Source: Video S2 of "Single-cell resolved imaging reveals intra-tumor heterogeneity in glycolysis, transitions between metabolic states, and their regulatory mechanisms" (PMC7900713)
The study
The authors use fluorescent biosensors, metabolomics and imaging in culture and in mouse tumours to study the metabolic state of individual breast cancer cells and what controls it.

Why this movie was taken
To follow intracellular glucose over time in several human breast cancer cell lines in culture. Four labelled panels: T47D (top left), MCF-7 (top right), ZR-75-1 (bottom left) and MDA-MB-231 (bottom right, triple-negative; the set spans oestrogen-receptor-positive and triple-negative types). All stably express a glucose FRET biosensor, in medium with 4.5 g/L glucose; no drug treatment is mentioned. Confocal ratio images in false colour: the scale runs from 0.1 (blue) to 3.0 (red), and a higher ratio means more intracellular glucose. Scale bar 100 µm. Timing is unclear: the caption says 10 h with an image every 30 s, but the printed clock runs 00:00 to 60:00 over 121 frames, which fits 60 min at 30 s per frame.

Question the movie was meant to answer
How does the glucose signal compare between cells and between lines, and does it change within individual cells over time?

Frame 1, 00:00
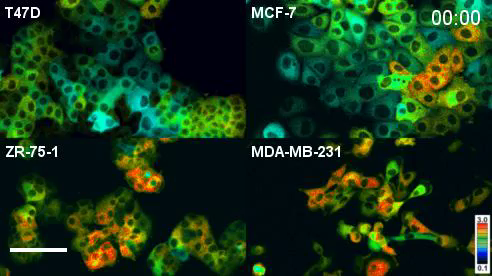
Each cell's glucose signal reflects a balance between supply and use. Glucose normally enters down its gradient through GLUT transporters, and hexokinase traps it as glucose-6-phosphate for glycolysis and other pathways. The FRET sensor reports the free glucose left between those steps, so a high ratio could mean fast uptake or slow phosphorylation; it does not measure flux. The sensor fills the cytoplasm and leaves nuclei dark, so this is mainly a cytosolic reading. Brightness probably follows sensor amount and focus, whereas the ratio carries the glucose information.

With no treatment mentioned, the movie tests whether each cell holds its own level in glucose-rich medium. At the start, cells already differ widely. T47D and MCF-7 form cohesive epithelial sheets with mostly low to intermediate ratios, but one group of MCF-7 cells reads high directly beside low neighbours. ZR-75-1 islands contain many high cells with a few low ones among them. The more scattered, often spindle-shaped MDA-MB-231 cells range from intermediate to high, and a long, lower-ratio cell lies against a high one. Neighbours share the same medium, so bulk glucose supply alone is unlikely to explain these contrasts. Like-reading patches could reflect shared lineage or local conditions; one frame cannot show whether they persist.

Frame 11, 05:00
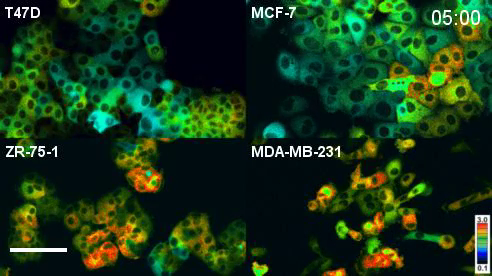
Most cells hold the glucose level they started with, so the differences between neighbours look like fairly stable cell states. The high MCF-7 group still borders low cells, the low T47D patch stays low, and the hottest ZR-75-1 islands remain hot. MDA-MB-231 cells crawl, retract and change partners, yet the long low cell and several high ones keep their readings, which argues against position alone setting the level.

The clearest local change is in the MCF-7 high group, where a bright, rounded cell without a dark nucleus now reads intermediate. It may be entering mitosis, when nuclear envelope breakdown lets sensor spread through the cell. One MDA-MB-231 cell also rounds up, with an intermediate centre inside a high rim. Thick, bright cells can saturate the detectors and distort the ratio, so a real glucose fall is unproven.

Moves of tens of micrometres are too fast for five minutes of typical MDA-MB-231 migration; frames about 5 min apart, giving the caption's 10 h, fit better.

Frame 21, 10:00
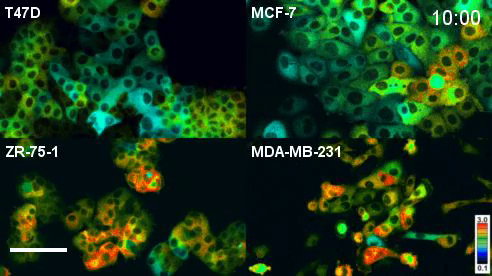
Most cells still hold their own glucose level, including some on the move: the very high MDA-MB-231 cell stays high beside its lower neighbour. Two cells do not. An MDA-MB-231 cell lying against the very high cells slides from intermediate to low between 08:00 and 10:00 while they stay high. The long low cell also slips lower between about 06:00 and 08:00 while still stretched out with a clear nucleus, then starts to turn back by 10:00. If I have followed them correctly, uptake has probably slowed or phosphorylation sped up in each, because their neighbours share the medium.

Rounding cells need more caution. The MDA-MB-231 cell with an intermediate centre flattens again and reads high throughout, so that centre was probably a thickness or detector effect rather than lost glucose. Another has closed over its dark nucleus into a compact ball, perhaps entering mitosis. The rounded MCF-7 cell stays undivided and reads slightly lower, consistent with prolonged mitosis but not proof of it. In T47D, a low cell at the margin of the gap, already round at 05:00, splits in two around 07:00-07:30 and stays low. The larger T47D and ZR-75-1 patches persist.

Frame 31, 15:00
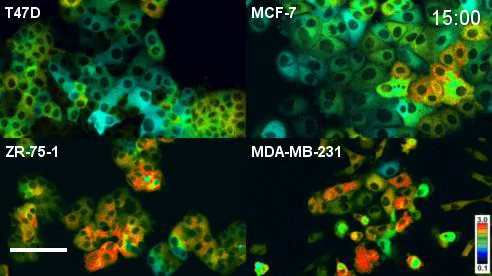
The rounded MCF-7 cell divides, confirming mitosis: it holds as a single ball, splits into two bright bodies around clock 13:00-13:30, and by 15:00 its daughters are spreading among the high cells. They now read intermediate to fairly high, so the lower mitotic reading recovers. That could be glucose use easing after division, or the end of a thickness effect. Roughly eight clock minutes rounded would be short for mitosis but ordinary if each stands for about 10 min, which supports the 10 h timescale.

In MDA-MB-231, the cell at the island's upper edge drops steadily from intermediate to low while the adjacent high cell stays high. It remains flat with a clear nucleus, making this a better case for cell-autonomous change, probably altered uptake or phosphorylation. The long low cell climbs back to intermediate; the rise is under way by 10:30, while it is still elongated, and continues as it retracts into a ball against its partner, so rounding does not explain all of it. The earlier compact ball regains a dark centre without visible division, weakening the mitosis reading. T47D and ZR-75-1 patches persist.

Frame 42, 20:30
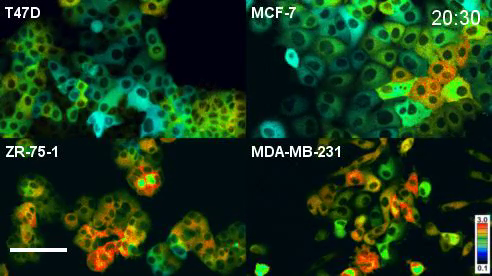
Intracellular glucose can rise again in a cell that had lost it. The MDA-MB-231 cell at the island's upper edge climbs gradually from low to low-intermediate, keeping a distinct nucleus and moving little. A reversal in unchanged medium suggests that its balance of uptake and phosphorylation is adjustable, rather than locked after the earlier fall. Its shape changes somewhat, so a smaller optical contribution remains possible. Nearby very high cells stay high while shifting contacts, so the rise is not a shared swing. A flat, bright T47D cell in the low patch also begins to rise by 20:00 without changing shape.

Two T47D cells of the low patch, both rounded and without dark nuclei since about 16:00, divide: one splits around 18:30-19:00, the other around 19:30-20:00. A third ball appears above them by 19:30. All read low like their neighbours, but these cells sit near the bottom of the range seen here, so a further mitotic fall could hardly show. An MCF-7 cell in the low group abruptly compacts around 20:30, also still low. Two intermediate centres in a hot ZR-75-1 island look bright enough for detector saturation, so I would not call them glucose loss.

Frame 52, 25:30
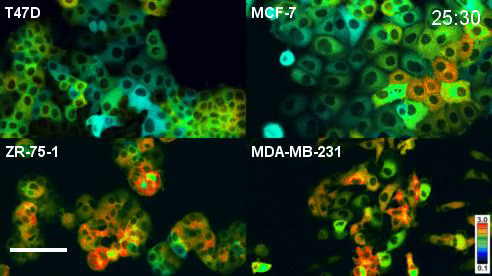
Free glucose keeps creeping up in a few individual cells while most neighbours hold steady, which points to local shifts in uptake or phosphorylation. The MDA-MB-231 cell at the island's upper edge moves further toward intermediate with its nucleus still distinct, extending its recovery. Beside the high MCF-7 group, a flat cell also climbs gradually from low-intermediate to intermediate. A small compartment at its edge, around its own dark centre, stays low. Because glucose should mix quickly within one cytoplasm, this is probably a separate overlapping or enclosed cell. The flat, bright T47D cell rises too, reaching low-intermediate by about 24:00 in place, so such swings are not confined to motile MDA-MB-231 cells.

The third T47D ball splits into two adjacent bodies between 24:30 and 25:30, and both still read low. The daughters of one earlier division, however, climb from low to intermediate as they spread by 24:00, whereas the other pair gains little. Two low MCF-7 cells are now round without visible nuclei, probably entering mitosis, and remain low. Division can therefore be followed by a rise, though thinning could add to it. The very high MDA-MB-231 cells reshape and regroup but stay high, so shape and contacts alone do not set their level.

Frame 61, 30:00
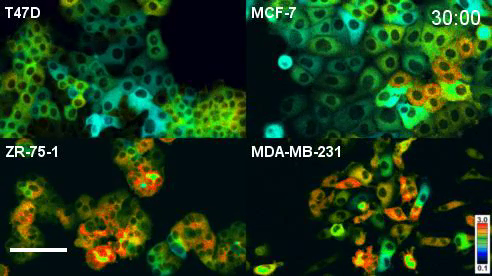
Free glucose is now falling in several individual cells while their neighbours stay high. The clearest is the MDA-MB-231 cell on the outer edge of the island: it slides from intermediate to low while lengthening against a very high cell, leaving a sharp low-high boundary. The cell below the island also falls, and the upper-edge cell gives back some of its recovery. These cells have probably slowed uptake or sped up phosphorylation, since adjacent cells share the medium.

In T47D, the flat bright cell that had been rising returns fully to low by 30:00, a complete swing in a cell that barely moves or changes shape. In MCF-7, the flat cell that had been climbing reverses, approaching its low companion, and a bright cell beside the hot group also falls. Many of the fallers are bright, so detector saturation could contribute, although dimmer neighbours mostly hold, as do the ZR-75-1 islands.

The T47D daughters of the last division flatten back into the sheet with nuclei visible, still low. The two round MCF-7 cells remain undivided. Another, near the panel's edge, loses its dark nucleus at 29:00 while still intermediate-high, then contracts and reads low by 29:30, so its drop is tied to rounding.

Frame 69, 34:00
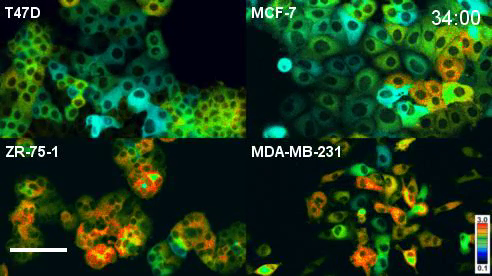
Individual MDA-MB-231 cells now swing in opposite directions, so the glucose balance is being reset cell by cell. A cell lying along the very high elongated cell drops from intermediate-high through intermediate to low-intermediate between about 31:00 and 34:00, roughly half an hour on the 10 h timescale. It lengthens but keeps a clear nucleus, and its neighbour stays hot, so slower uptake or faster phosphorylation is more likely than a shared supply change. The upper-edge cell sinks well into the low range, losing its earlier recovery; that cell has now fallen, risen and fallen again.

The outer-edge cell that had fallen climbs back to low-intermediate, as does the cell below the island. Both shift against hot cells, so overlap could contribute to the rise, especially in the former.

In MCF-7, the round cell near the panel's edge divides around 32:30-33:00. Both halves first read low like the parent ball; by 34:00 one is flattening and back to intermediate while the other still reads low, so recovery follows respreading. One bright cell beside the hot group continues down to low. The left-hand round cell remains undivided, and the lower one has broadened. T47D and ZR-75-1 patches largely hold.

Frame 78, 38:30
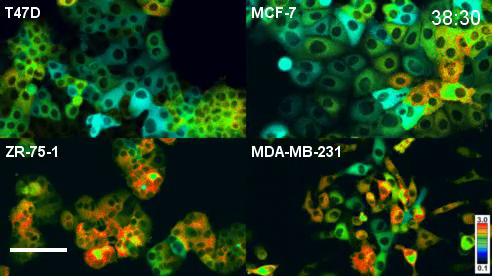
Free glucose is still being reset cell by cell in MDA-MB-231, in opposite directions. The cell along the very high one keeps falling, reaching low by about 36:00, then levels off with a slight rise. The upper-edge cell, at its lowest around 34:00, climbs again to low-intermediate with a clear nucleus. The outer-edge cell loses its partial recovery, and its slender body reads low between hot neighbours. Repeated reversals in shared medium suggest a shifting balance of uptake and phosphorylation, probably over an hour or so if clock minutes are really tens of minutes.

The MCF-7 daughters near the panel's edge finish flattening, show nuclei by 36:00-37:00 and return to intermediate or intermediate-high, so the low mitotic reading again proves reversible. In T47D, a cell of the left patch is round by 37:00 and another, between the patches, by 38:00. The first drifts down within the intermediate range, while the second changes little as its nucleus disappears.

The left MCF-7 ball stays low and undivided after more than 13 clock minutes, so mitotic delay or detachment is possible; the lower one appears to be flattening without visible division. The bright MCF-7 cells that fell remain low. ZR-75-1 largely holds; a new intermediate centre in a hot, bright cell may again be saturation.

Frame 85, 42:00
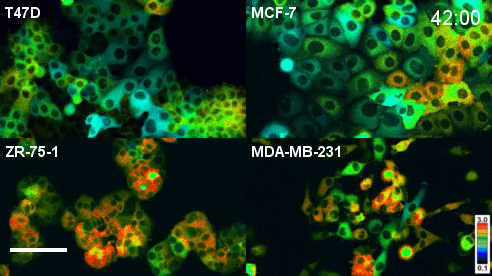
Free glucose now rises in several low cells, but not all, so this looks like local rebalancing rather than a change in the medium. In MDA-MB-231, the cell that had dropped to low by 36:00 climbs steadily to intermediate with its nucleus distinct; the upper-edge cell above it also regains intermediate, completing its second recovery, and the one below the island rises. The slender outer-edge cell stays low. In ZR-75-1, a low cell in the right-hand islands moves toward intermediate, and in MCF-7 a bright cell that had fallen beside the hot group starts back up. Uptake has probably gained on phosphorylation in these cells; similar timing could be coincidence or a mild shared influence.

Two hot MDA-MB-231 cells round up by 41:00-42:00, each with an intermediate centre inside a hot rim. They may be entering mitosis, but the centres are probably a brightness artefact.

Mitosis continues in T47D: the left-patch ball separates around 40:00, and a cell below the second ball rounds up at 40:00. These two round cells read progressively lower while their brightness hardly changes, and the lower one is not at maximum brightness. Saturation alone would not explain that, so falling glucose during mitosis is plausible. The lower MCF-7 ball has flattened around a dark nucleus without visible division. The left ball remains undivided.

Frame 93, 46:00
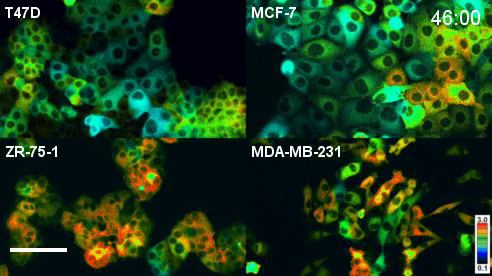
Free glucose now recovers in the slender outer-edge MDA-MB-231 cell, which climbs from low to low-intermediate between 42:00 and about 44:30, then holds. Its nucleus stays visible as it lengthens against higher cells, so uptake has probably gained on phosphorylation, with some possible overlap. In the left part of the island, a cell turns low by 45:30. In ZR-75-1's right-hand islands, one formerly low cell keeps rising, reaching intermediate-high, while its neighbour slips lower. These opposing changes weaken the idea of a mild shared influence.

The lower rounded MDA-MB-231 cell holds as a ball until 45:00 and splits in two by 45:30, confirming mitosis. The upper extends a process toward a cell above; by 45:30 the ball is gone and hot bodies lie there, fitting translocation or division. Both sites stay intermediate-high to high, supporting an optical origin for the former centres.

In T47D, the lower round cell keeps losing ratio at steady brightness until it splits around 45:00-45:30, and its daughters then begin to rise. The other ball gives way by 43:00 and that site also climbs again by 46:00. The dip and rebound look tied to mitosis. In MCF-7, a low cell rounds up by 44:30 while the left ball persists.

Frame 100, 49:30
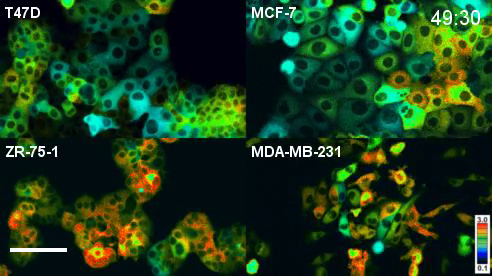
Free glucose is falling again in some MDA-MB-231 cells while others hold high. In the left part of the island, an intermediate cell slips to low by 49:30, narrowing but keeping a clear nucleus, so slower uptake or faster phosphorylation is likely. The cell below the island loses its earlier rise as it shortens, then draws into a compact low ball with no visible nucleus, probably entering mitosis. Its drop starts while it is still elongated, so rounding may not explain all of it.

Two joined hot cell bodies near the site of the upper rounded cell stretch into a dumbbell around 47:00 and part by 47:30. The lower body already lay against the ball before it disappeared, so two touching cells pulling apart is at least as likely as daughters separating. Both stay high, and their intermediate centres are probably saturation.

In MCF-7, the low ball at the upper margin of the sheet divides around 48:00-48:30, and its daughters start low. The bright cell beside the hot group that had partly recovered fluctuates but stays above its lowest reading. A low cell near the persistent ball rounds up abruptly by 49:30, still low. T47D and ZR-75-1 largely hold.

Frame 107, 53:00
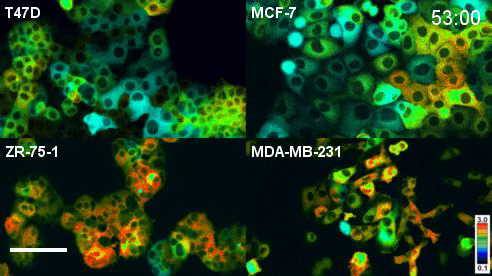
Free glucose keeps moving in opposite directions in neighbouring MDA-MB-231 cells. The cell that had fallen to low by 36:00 climbs from intermediate toward intermediate-high while keeping a distinct nucleus; uptake has probably stayed ahead of phosphorylation. In the left part of the island, the cell that had just fallen stays low, then draws into a compact ball and loses its dark nucleus by 53:00. Its fall came before the rounding, so shape alone does not explain it; mitotic entry is possible.

The low ball below the island elongates at 50:30 and by 51:00 appears as a bright body against the cells above and a fainter one beyond it, which blends in by 52:30. This may be a division partly out of the focal plane; MDA-MB-231 cells are known to divide or overlap vertically (PMC4049640). The site then reads higher, but overlap with cells above could account for that.

In MCF-7, a cell below the hot group rounds up by 50:30 and slips to intermediate, and two more low cells are round by 53:00, possibly entering mitosis. The flat sheet bordering the hot group has meanwhile risen from intermediate toward intermediate-high across several touching cells, a shared drift rather than one cell's swing. T47D and ZR-75-1 largely hold.

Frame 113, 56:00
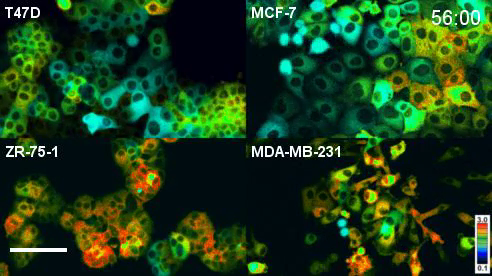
Mitosis is now clear in two cell lines. The left-island MDA-MB-231 ball splits into two between 55:30 and 56:00, confirming mitotic entry. Its fall in free glucose began before it rounded and both daughters stay low, so this cell carried a low state into division.

Three MCF-7 cells divide. The one below the hot group separates around 53:30-54:00, its daughters reading intermediate; a ball at the sheet's upper margin splits at 55:00; and the ball above the persistent one pinches in two by 55:30, its daughters low. Beside it, a flat intermediate cell loses its dark nucleus by 55:00, probably through nuclear envelope breakdown, and still reads intermediate. By 55:30 it has contracted and reads low. A fall this tightly tied to rounding could be mitotic change in uptake or phosphorylation, but bright round MCF-7 cells converge on a similar low reading, as detector saturation could produce, so real glucose loss is unproven here.

A T47D cell in the low patch is round by 54:00, still low. The persistent MCF-7 ball remains undivided. The MDA-MB-231 cell recovering since 36:00 continues into intermediate-high, and ZR-75-1 largely persists.

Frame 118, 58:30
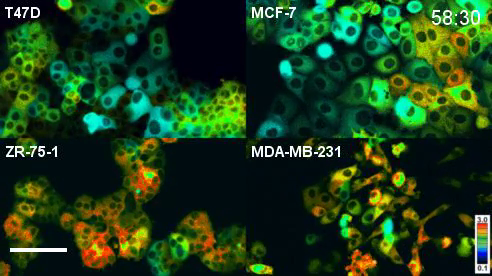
The MCF-7 cells that have just divided regain free glucose as they spread. The daughters above the persistent ball flatten together around 57:00, show nuclei again, and climb from low to low-intermediate by 58:30. The left-island MDA-MB-231 daughters also broaden and rise slightly. Uptake may be overtaking phosphorylation after division, but thinning would produce the same trend optically.

The opposite happens as cells compact. An MCF-7 cell below the hot group loses its dark nucleus by 58:00 and turns from intermediate to low, probably entering mitosis, while the flat cell against it keeps its nucleus and changes less. In the lower MDA-MB-231 island, a low-intermediate cell contracts into a bright bar and drops to low around 57:30, so shape confounds its fall.

The very high branched MDA-MB-231 structure separates into two bodies by 57:30. Both stay high, so it was probably two touching cells. Another T47D cell rounds up at 57:30, still low. In the right-hand ZR-75-1 islands, the cell that had climbed to intermediate-high slips back to intermediate while keeping its shape and nucleus, so reversible swings occur in this line too.

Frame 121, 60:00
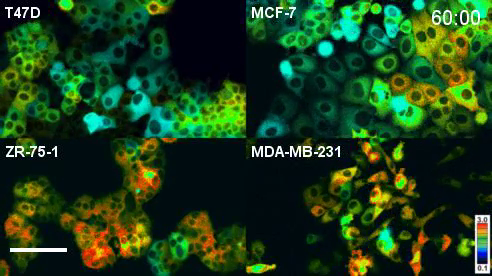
Free glucose stays low through a T47D division: the round cell in the low patch splits into two by 59:00, and the daughters flatten and dim into the sheet by 60:00. The MDA-MB-231 left-island daughters keep rising, from low toward low-intermediate as they separate and reshape. Uptake may be regaining on phosphorylation, though thinning and the lower daughter's overlap with a higher neighbour could contribute.

The compacted MCF-7 cell below the hot group tightens further and stays low and undivided, while the flat cell against it keeps its nucleus and intermediate reading. The MDA-MB-231 bar broadens but remains low, and one hot cell loses its intermediate centre as it flattens, again pointing to an optical effect. The right-hand ZR-75-1 cell falls further, from intermediate to low-intermediate.

At the end, the low T47D patch keeps its starting level and the hot MCF-7 group remains high, though softened. The MCF-7 sheet beside it has risen to intermediate-high, and many ZR-75-1 cells read somewhat higher than at the start. Individual MDA-MB-231 cells fluctuated most visibly, and single T47D, MCF-7 and ZR-75-1 cells also swung. Glucose balance therefore appears mainly set cell by cell, but adjustable, with some slow drift shared among neighbours.

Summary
Free cytosolic glucose in each cell balances entry through GLUT transporters against trapping by hexokinase; the FRET ratio reports that balance, not flux (PMC3605549). At 00:00 neighbours in the same medium already differ, and many cells roughly hold their level to 60:00, most strictly the low T47D patch. The hot MCF-7 group softens, the sheet beside it rises to intermediate-high, mostly after 42:00, and many ZR-75-1 cells drift up.

MDA-MB-231 cells crawl and fluctuate most. The upper-edge cell falls by 15:00, partly recovers by 25:30, sinks by 34:00 and recovers again by 42:00-44:30. A different cell just below it falls from intermediate-high to low between 31:00 and 36:00, then climbs back to intermediate-high by 60:00. Shifting uptake or phosphorylation is the likely cause, though neither was measured. Single cells also swing in T47D (up by 24:00, down by 30:00), MCF-7 (down by 34:00, partly up by 44:00) and ZR-75-1 (up by 46:00, down by 60:00).

Divisions include MCF-7 (13:00-13:30, 32:30-33:00, 48:00-48:30, and three at 53:30-55:30), T47D (07:00-07:30, two at 18:30-20:00, 25:00, 40:00, 45:00-45:30, 59:00) and MDA-MB-231 (45:00-45:30, 55:30-56:00). Cells commonly divide 5 to 16 frames after rounding. That is minutes by the printed clock but about 25-80 min at 5 min per frame, so the caption's 10 h fits better.

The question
The movie answers partly. Within lines, glucose clearly varies between cells: hot MCF-7 cells border low ones, and T47D has low and intermediate patches (00:00, 60:00). Between lines, ZR-75-1 and MDA-MB-231 generally read higher than T47D and MCF-7, but ranges overlap and receptor status does not separate them, since oestrogen-receptor-positive ZR-75-1 reads high. One field per line, without calibration or known matched settings, makes this ranking tentative. In the companion wash-out movie, glucose-free MCF-7 cells look much like the lowest cells here, so those may hold little free glucose if the settings match.

Over time, most cells change little while some change gradually and reversibly, best shown in MDA-MB-231 (15:00, 25:30, 34:00, 42:00). Rounding, overlap and possible detector saturation make many other changes uncertain.

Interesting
1. Glucose reverses in individual cells with visible nuclei, in all four lines. This could reflect changing GLUT activity at the membrane or hexokinase activity. I am fairly confident in the ratio changes, less so in the cause. Pair the sensor with a glucose-insensitive control, and track its decline after acute GLUT block alongside tagged GLUT1.

2. The ratio falls as many cells round for mitosis and rises as daughters spread (MCF-7, 13:00-15:00, 30:00-37:00, 57:00-58:30; T47D, 40:00-46:00). Mitosis may raise glucose use or lower uptake. Bright MCF-7 balls could be saturated, but a T47D ball below maximum brightness also reads lower and lower; confidence is moderate in the dip, low in its cause. The left-island MDA-MB-231 cell fell before rounding. Test with the control sensor, unsaturated z-stacks and a cell-cycle reporter.

3. Like-reading cells cluster with sharp boundaries. Glucose state may be inherited through lineage, or set by local conditions or sensor expression. One pair of T47D daughters stayed low while another rose, so inheritance is not strict. Clustering is clear, inheritance speculative. Barcode or track lineages, then replate sorted high and low cells together.

